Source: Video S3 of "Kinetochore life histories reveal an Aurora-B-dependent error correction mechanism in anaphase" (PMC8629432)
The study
The authors film living human hTERT-RPE1 cells, a non-transformed near-diploid line, by lattice light-sheet microscopy, track kinetochores in 3D from late prometaphase or metaphase through anaphase, and score how far each one trails its group during anaphase.

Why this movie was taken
It is an example cell in which one kinetochore, called k1, and its sister were chosen for annotation. One NDC80 allele is tagged with eGFP, so the white spots are kinetochores; chromosome arms, microtubules and spindle poles are not labelled. Red marks, visible in the last frame, annotate k1 and its sister. Single panel, maximum-intensity Z-projection; the grey surround is blank and the image area differs in size between first and last frames. Volumes were taken every 4.7 s; no clock or scale bar is seen in the two frames checked. The paper pools cells after DMSO or 2 h or 4 h nocodazole and washout; which applies here is not stated.

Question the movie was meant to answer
How do the annotated kinetochore and its sister move in metaphase and anaphase compared with the other kinetochores, and does their spot shape change?

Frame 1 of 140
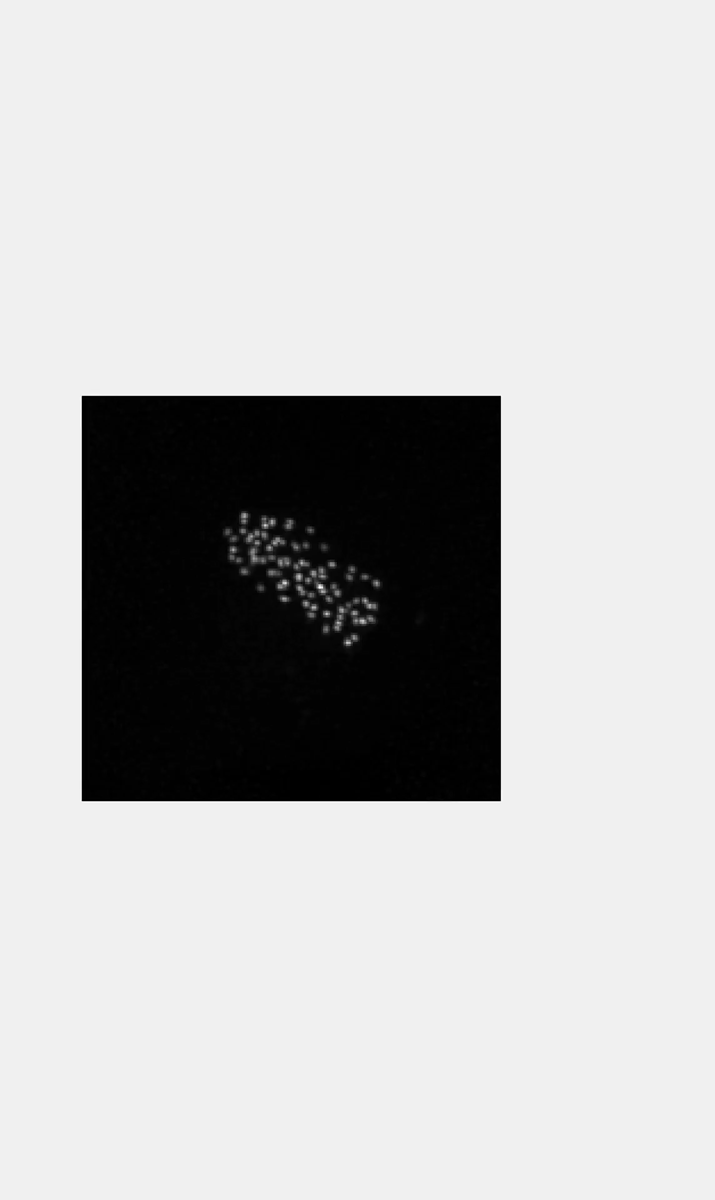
Each spot is a kinetochore of a dividing RPE1 cell, the protein assembly that couples a chromosome to spindle microtubules, seen through Ndc80-eGFP, part of the complex that grips microtubule ends. A near-diploid cell should carry about 92 in 46 sister pairs. Normally, sisters bind microtubules from opposite poles while cohesin holds their chromatids together; microtubule growth and shrinkage move the pairs back and forth, and anaphase begins once separase cuts cohesin. A kinetochore held by microtubules from both poles (merotelic) can pass the checkpoint, which mainly senses missing attachment, and then lag in anaphase. The movie asks whether k1 moves or changes shape differently from its peers, before and after sisters part.

The cell is now in late prometaphase or metaphase: its kinetochores form one broad, elongated band, with no bright ones stranded far from it and no split into two groups. The unseen spindle axis probably runs across the band's short dimension. Many spots lie as close doublets, consistent with sisters still joined, although projection can also overlay unrelated kinetochores. The spots are compact, with none obviously stretched. The band is still loose, with a few kinetochores at its edges, which could reflect unfinished congression, normal oscillation or a tilted plate. Neither k1 nor its sister is marked yet.

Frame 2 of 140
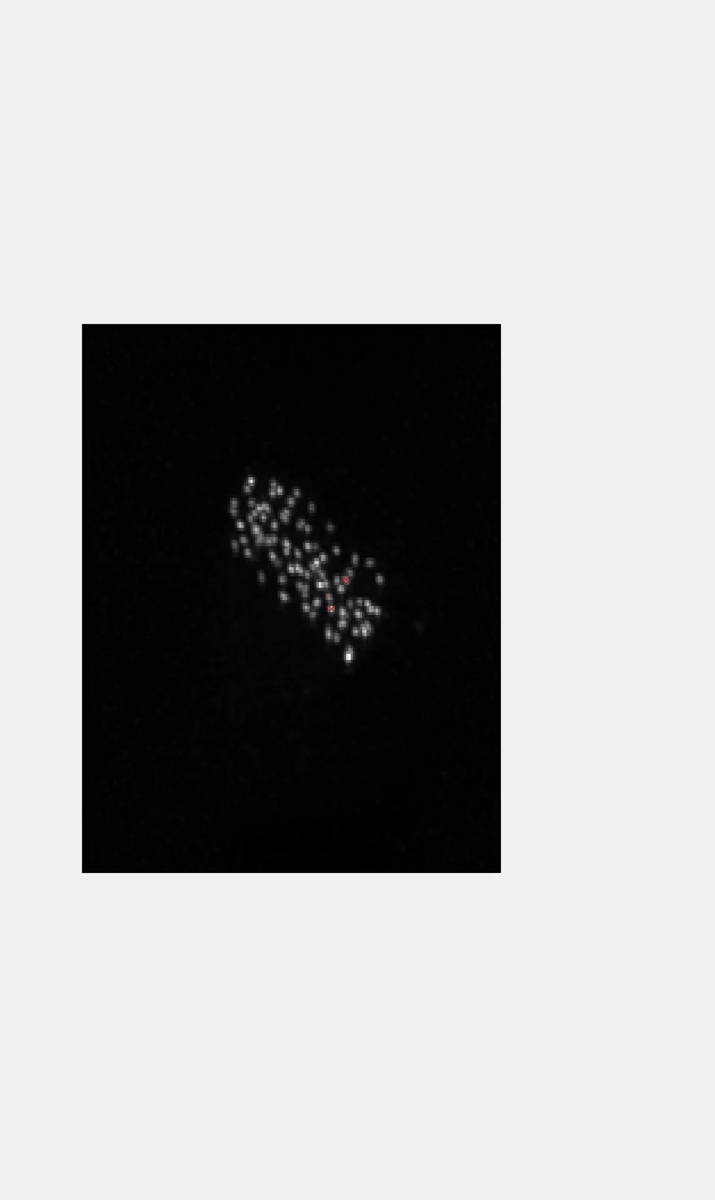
The cell stays in late prometaphase or metaphase: its kinetochores still form one band, with small, uncoordinated shifts as expected of pairs being jostled by growing and shrinking microtubules. At the band's end, a doublet now overlaps as a single bright spot, more likely through motion or rotation in projection than through Ndc80 gain. The band looks steeper and the spots longer only because the image is stretched vertically, so this is neither spindle rotation nor kinetochore deformation.

Two crosses now mark what should be k1 and its sister, though not which is which. They lie apart across the band's short dimension, toward opposite faces, as expected if sisters are pulled toward opposite poles. This geometry cannot rule out merotely, where one kinetochore also binds the wrong pole. The marked pair is wider than many of the close doublets I earlier linked to joined sisters, so many of those may be unrelated neighbours. The band's unity argues against anaphase.

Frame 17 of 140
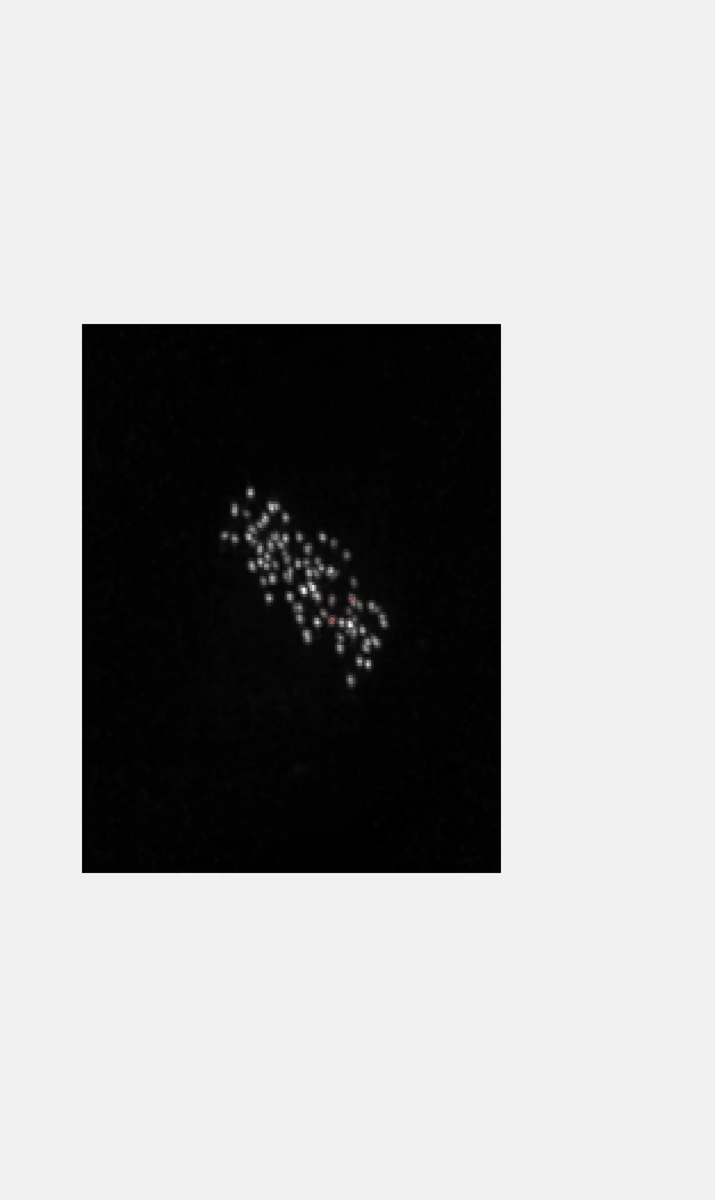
The marked sisters complete most of one metaphase oscillation, still tethered to each other. Over about 70 s, both shift together toward one face of the band for roughly the first 40 s, then reverse and return toward the opposite face, against the slower drift of the band as a whole. This is what a pair bound to both poles would do: microtubules shrink at the leading kinetochore and grow at the trailing one until the two swap roles. Their projected spacing shortens, widens, shortens again and widens, changing about one and a half-fold each time but never exceeding its starting value. This probably reflects stretch and recoil of the intervening chromatin, though tilt in depth would also alter it.

Neighbouring kinetochores make similar excursions, mostly smaller, and neither sister shows lasting elongation. A merotelic kinetochore could still oscillate this way. The bright spot at the band's end has dimmed, fitting the earlier overlap reading. The single band argues against anaphase onset.

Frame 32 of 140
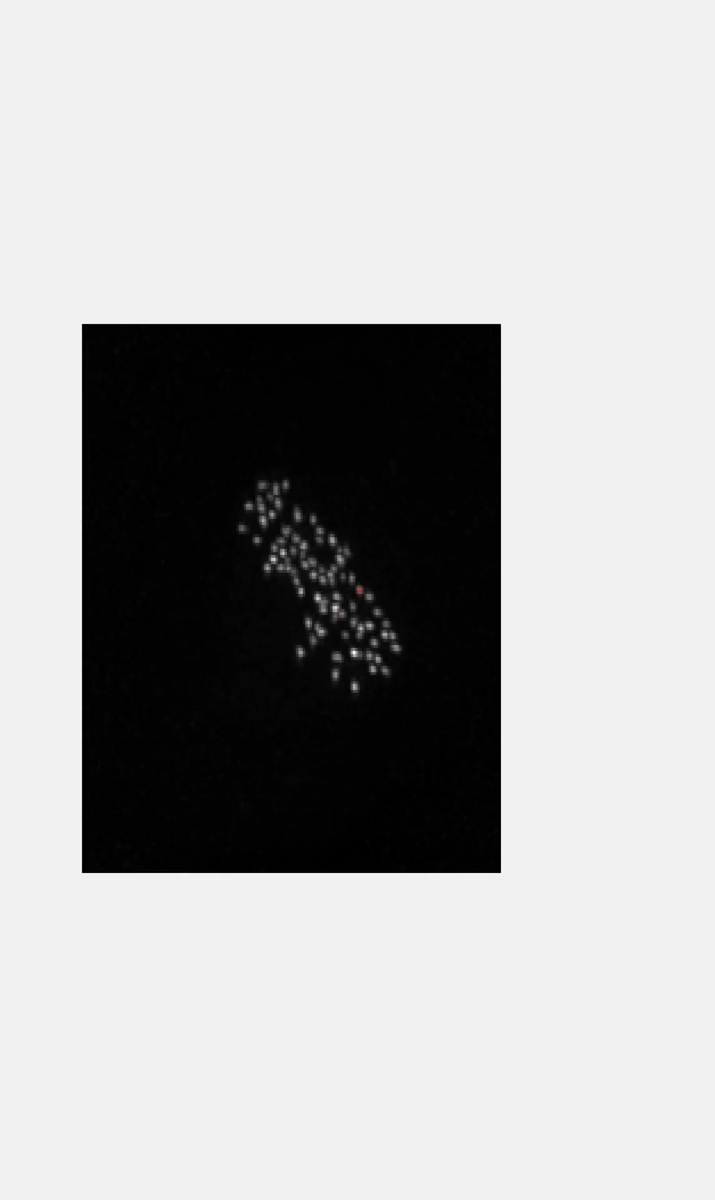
The chromosome carrying the marked sisters keeps oscillating in metaphase, reversing twice more over about 70 s. The pair first continues a little toward the face it was approaching, then moves back toward the opposite face for roughly 30-40 s, and finally reverses again. Some of this is drift of the whole band, but the pair also moves relative to the kinetochore at the band's end. Repeated reversals fit microtubules switching between growth and shrinkage, with stretched chromatin between the sisters probably helping to coordinate the switches.

The sisters stay tethered while both are marked. Their projected spacing narrows by about a third around each turn and widens again during the runs between, as chromatin recoiling at each switch would do, though tilt in depth could add to it. In the current frame only one is marked, near the band's edge after its fastest excursion here. The missing mark is probably a tracking gap, so it is not evidence of separation. Neither sister shows lasting elongation. The band turns slightly but remains single, which argues against anaphase onset.

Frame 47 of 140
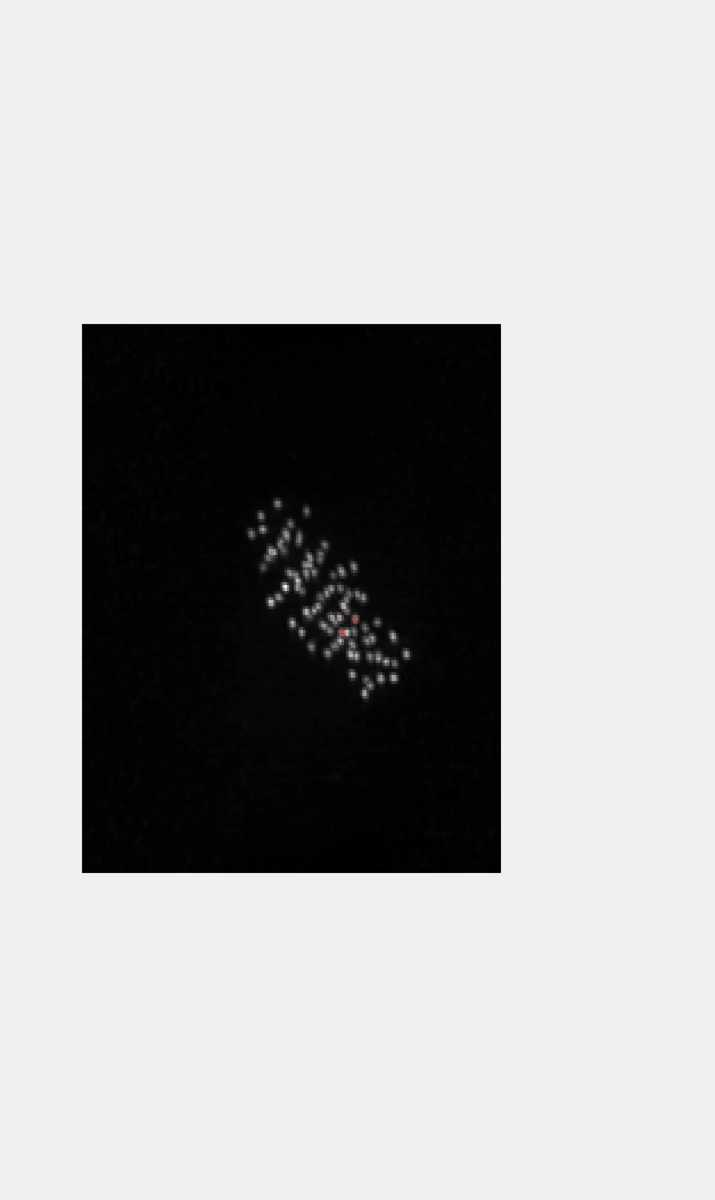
The marked sisters make another half-turn of their metaphase oscillation. They travel together to the opposite face of the band in about 33 s, reverse, move back for about 28 s, then nearly stall inside the band. The kinetochore at the band's end shifts much less, so most of this is the chromosome's own movement. The force direction probably flips as the leading sister's microtubules switch to growth and the trailing sister's to shrinkage.

Both marks return, supporting a tracking gap earlier. Projected spacing is widest as the pair nears the turn and narrower just after it. That fits the leading sister switching first and the chromatin relaxing, though tilt in depth could produce so small a change.

The band becomes slightly shorter and more even, and many spots line up in twos across its short dimension, as bioriented sisters would. One unmarked kinetochore also strays past the edge and partly returns, so the marked pair is not exceptional. Neither marked sister stays elongated, and nothing suggests anaphase onset.

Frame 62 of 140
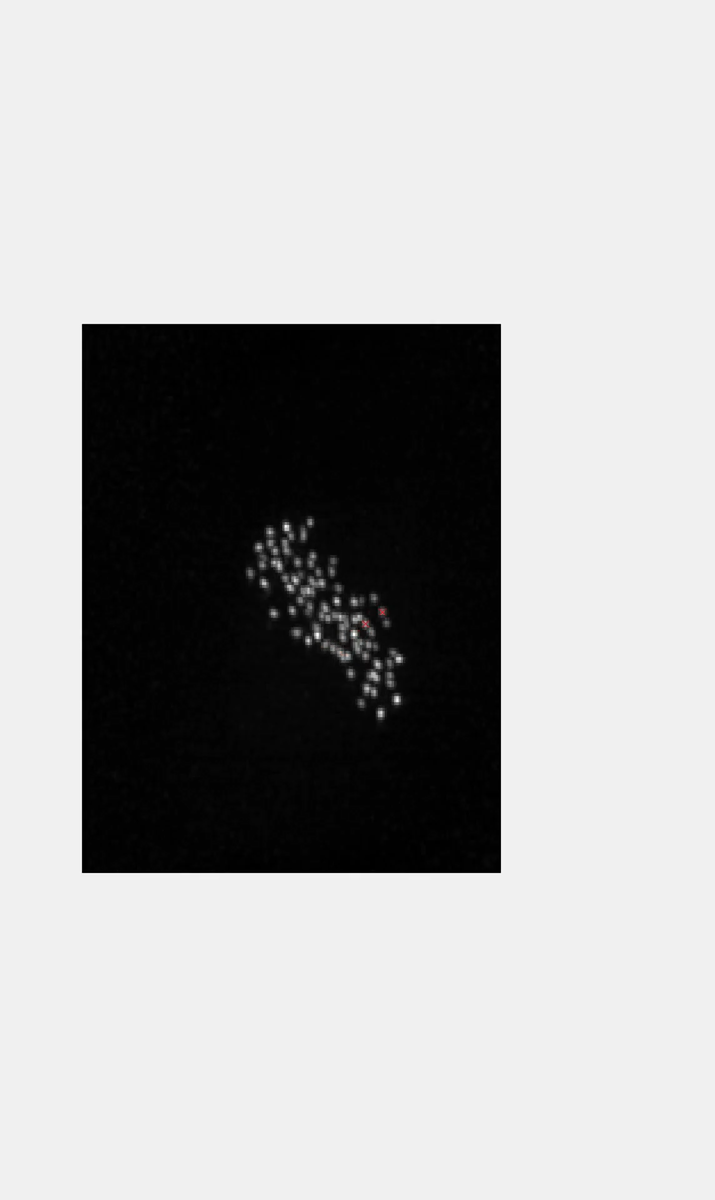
The chromosome carrying the marked sisters remains in bioriented oscillation and now makes its clearest one-way run of this stretch. After a pause of about 10-15 s, the pair moves toward one face of the band, turns some 15-20 s later, then travels steadily for about 33 s to the opposite face, covering roughly twice its projected spacing. The band's end drifts much less and in a different direction, so this is mostly the chromosome's own motion.

The turn hints at the order of switching. Spacing is widest shortly before it; then the leading sister stalls while the trailing one keeps approaching, and only afterwards do both reverse. This supports the earlier idea that the leader's microtubules switch first and the stretched chromatin recoils, though tilt in depth remains possible.

The outer sister now sits at the band's edge beside an unmarked kinetochore. The sisters remain tethered, without lasting elongation, and the single band shows no anaphase onset.

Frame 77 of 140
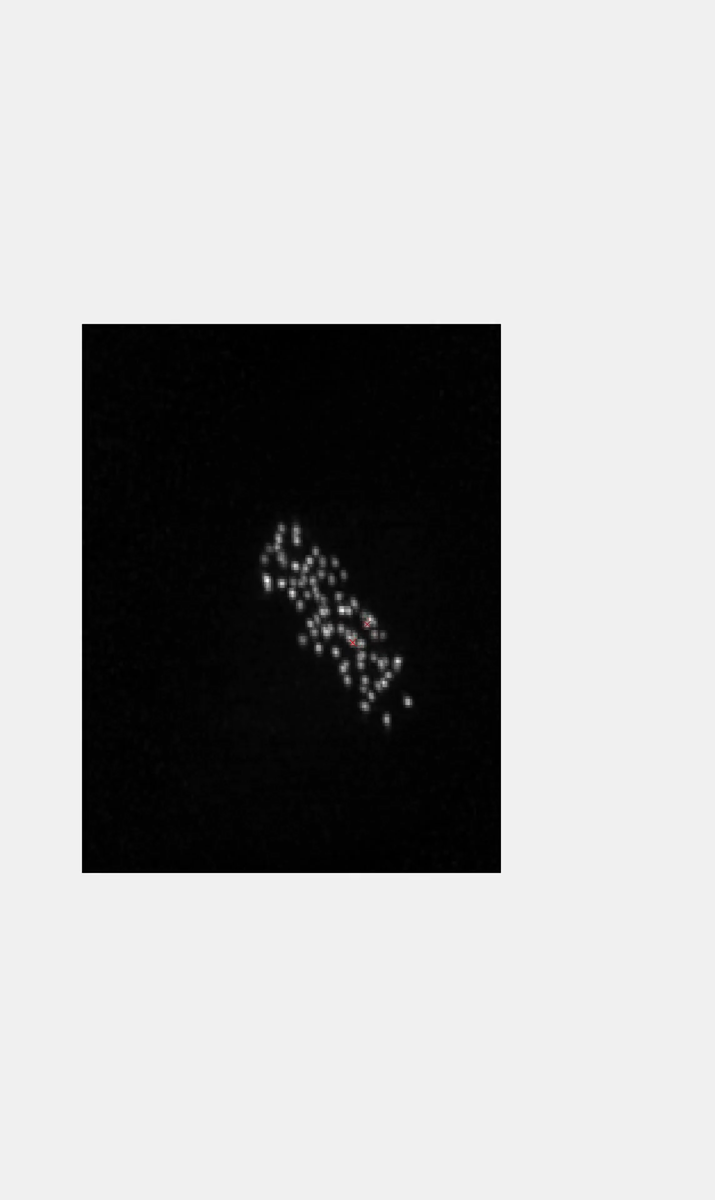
The chromosome carrying the marked sisters reverses again, then its metaphase swings shrink. From the band's edge, both sisters move inward together for roughly 25 s, while the kinetochore at the band's end shifts much less. Microtubules at the inner, now leading sister have probably switched to net shortening, with those at the outer sister lengthening. The pair then keeps reversing with much smaller swings: briefly outward for about 10 s, inward again for about 15 s, and outward together for the last 20 s or so. It is still oscillating, but over only about a quarter to a third of its earlier run. Spacing fluctuates without a lasting increase, so the sisters remain tethered.

The plate becomes narrower and more even as scattered kinetochores draw in, probably through alignment, though rotation could contribute. In RPE1 cells generally the plate narrows as anaphase nears [PMC12935310]. The doublet at the band's end widens modestly, which could be stretch if these are sisters, or a change of tilt. With the marked pair not separating and the band still single, this does not indicate anaphase. Neither marked sister shows lasting elongation.

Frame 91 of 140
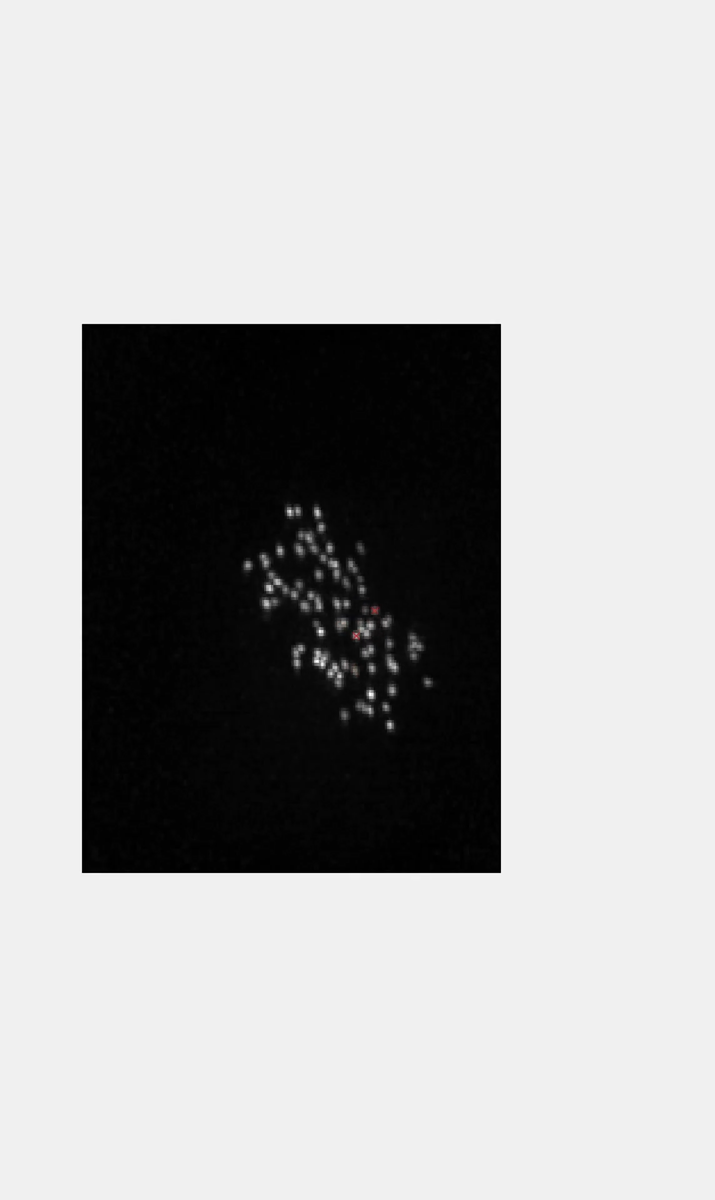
Anaphase has probably begun: the cell is now releasing its sister chromatids. For about 40 s the kinetochores stay in one band and the marked sisters remain tethered, their spacing merely fluctuating. Then, within the last 25 s or so, the band broadens across its short dimension and dark gaps open as kinetochores shift toward both faces. The marked sisters spread to about one and a half times their recent projected spacing, without recoiling. So many kinetochores parting together favours separase cutting cohesin, with shortening kinetochore microtubules and spindle elongation probably pulling them apart, though rotation in depth could add to the broadening.

Segregation already looks uneven. One marked sister lies near the outer face, but the other remains inside the widening gap, behind neighbours apparently heading the same way. This could be early lagging from merotely, a late start, or simply the pair's off-centre position; its later path should distinguish these. Neither marked kinetochore is clearly elongated yet.

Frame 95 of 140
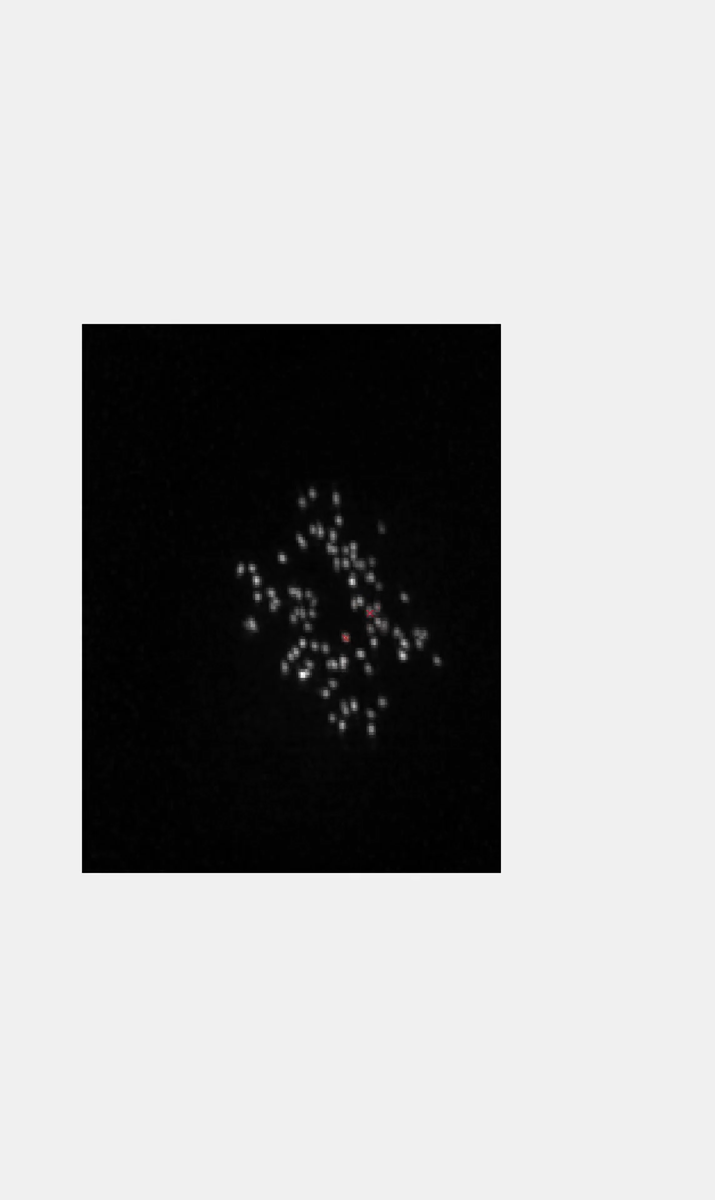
Anaphase is now confirmed: the cell's kinetochores are parting into two groups, and over about 19 s the scattered gaps join into one dark central space. Cohesin has evidently stopped holding most sisters, and shortening kinetochore microtubules, probably with spindle elongation, carry the groups apart. Separation is clearest in the middle of the plate, and the groups still overlap near one end, perhaps because of tilt.

The marked sisters segregate poorly by comparison. Their projected spacing stays nearly flat, then ends only about 15% wider, while neighbours part much further. Both sisters shift the same way, toward the inner sister's side, much as a joined pair does in metaphase. The inner sister roughly keeps pace with its group but is left exposed in the gap behind it, which strengthens the case for lagging. The outer sister slips slightly back toward the spindle's middle while others move past it, so it no longer leads its own side; its mark drops out for one volume in a crowded spot, so its path is less certain.

Merotely could hold the inner sister back, but sisters that move together point at least as strongly to residual linkage or late release. The inner sister is not visibly elongated, though its mark hides some of its shape.

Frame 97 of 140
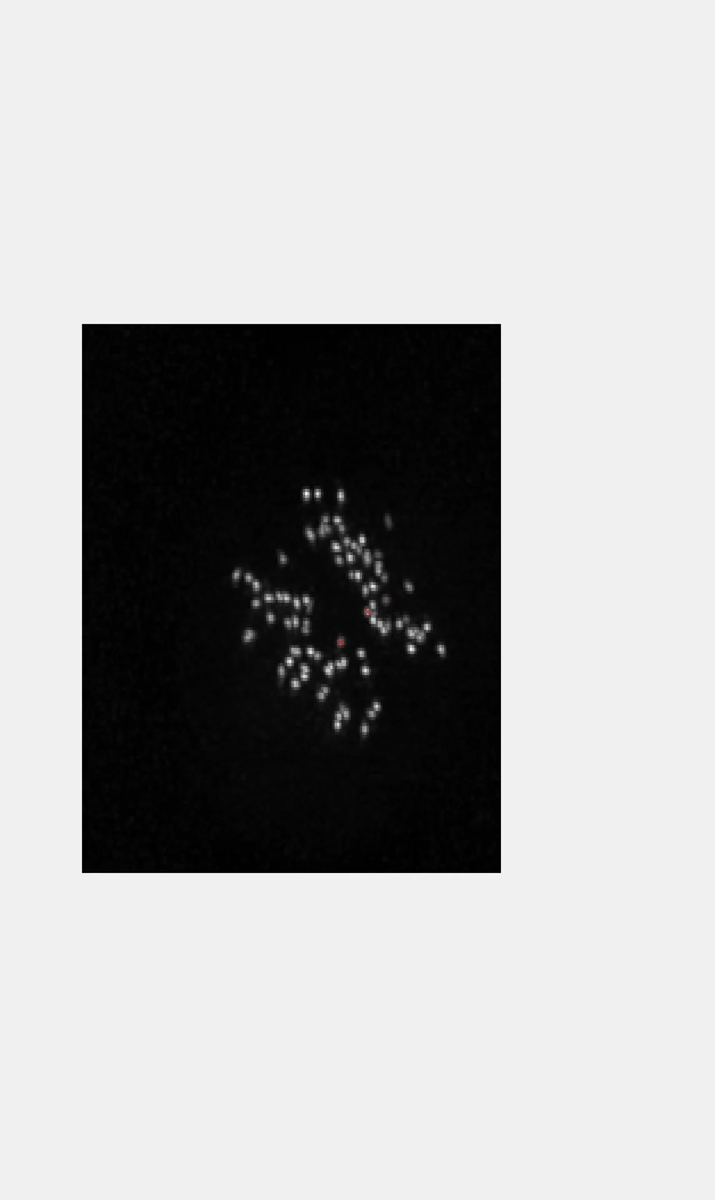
The cell continues anaphase, pulling its sister chromatids further apart over about 9 s. The central gap widens and clears, and the group on the outer sister's side draws into a tighter, more continuous row. This fits shortening kinetochore microtubules, probably aided by spindle elongation, carrying each group as a unit. The groups still meet near one end, so tilt or uneven release there remains possible.

The marked sisters do separate, but modestly. Their projected spacing grows by roughly 15%, nearly all in the first 5 s, while neighbours across the gap gain more. The inner sister edges toward its group yet remains exposed in the gap, trailing it, while the outer sister now lies on its row's gap-facing edge. Continued widening weakens the idea of a rigid residual linkage, but a merotelic brake on the inner sister or late release still fits. Neither sister is clearly elongated, although the marks partly cover their shape.

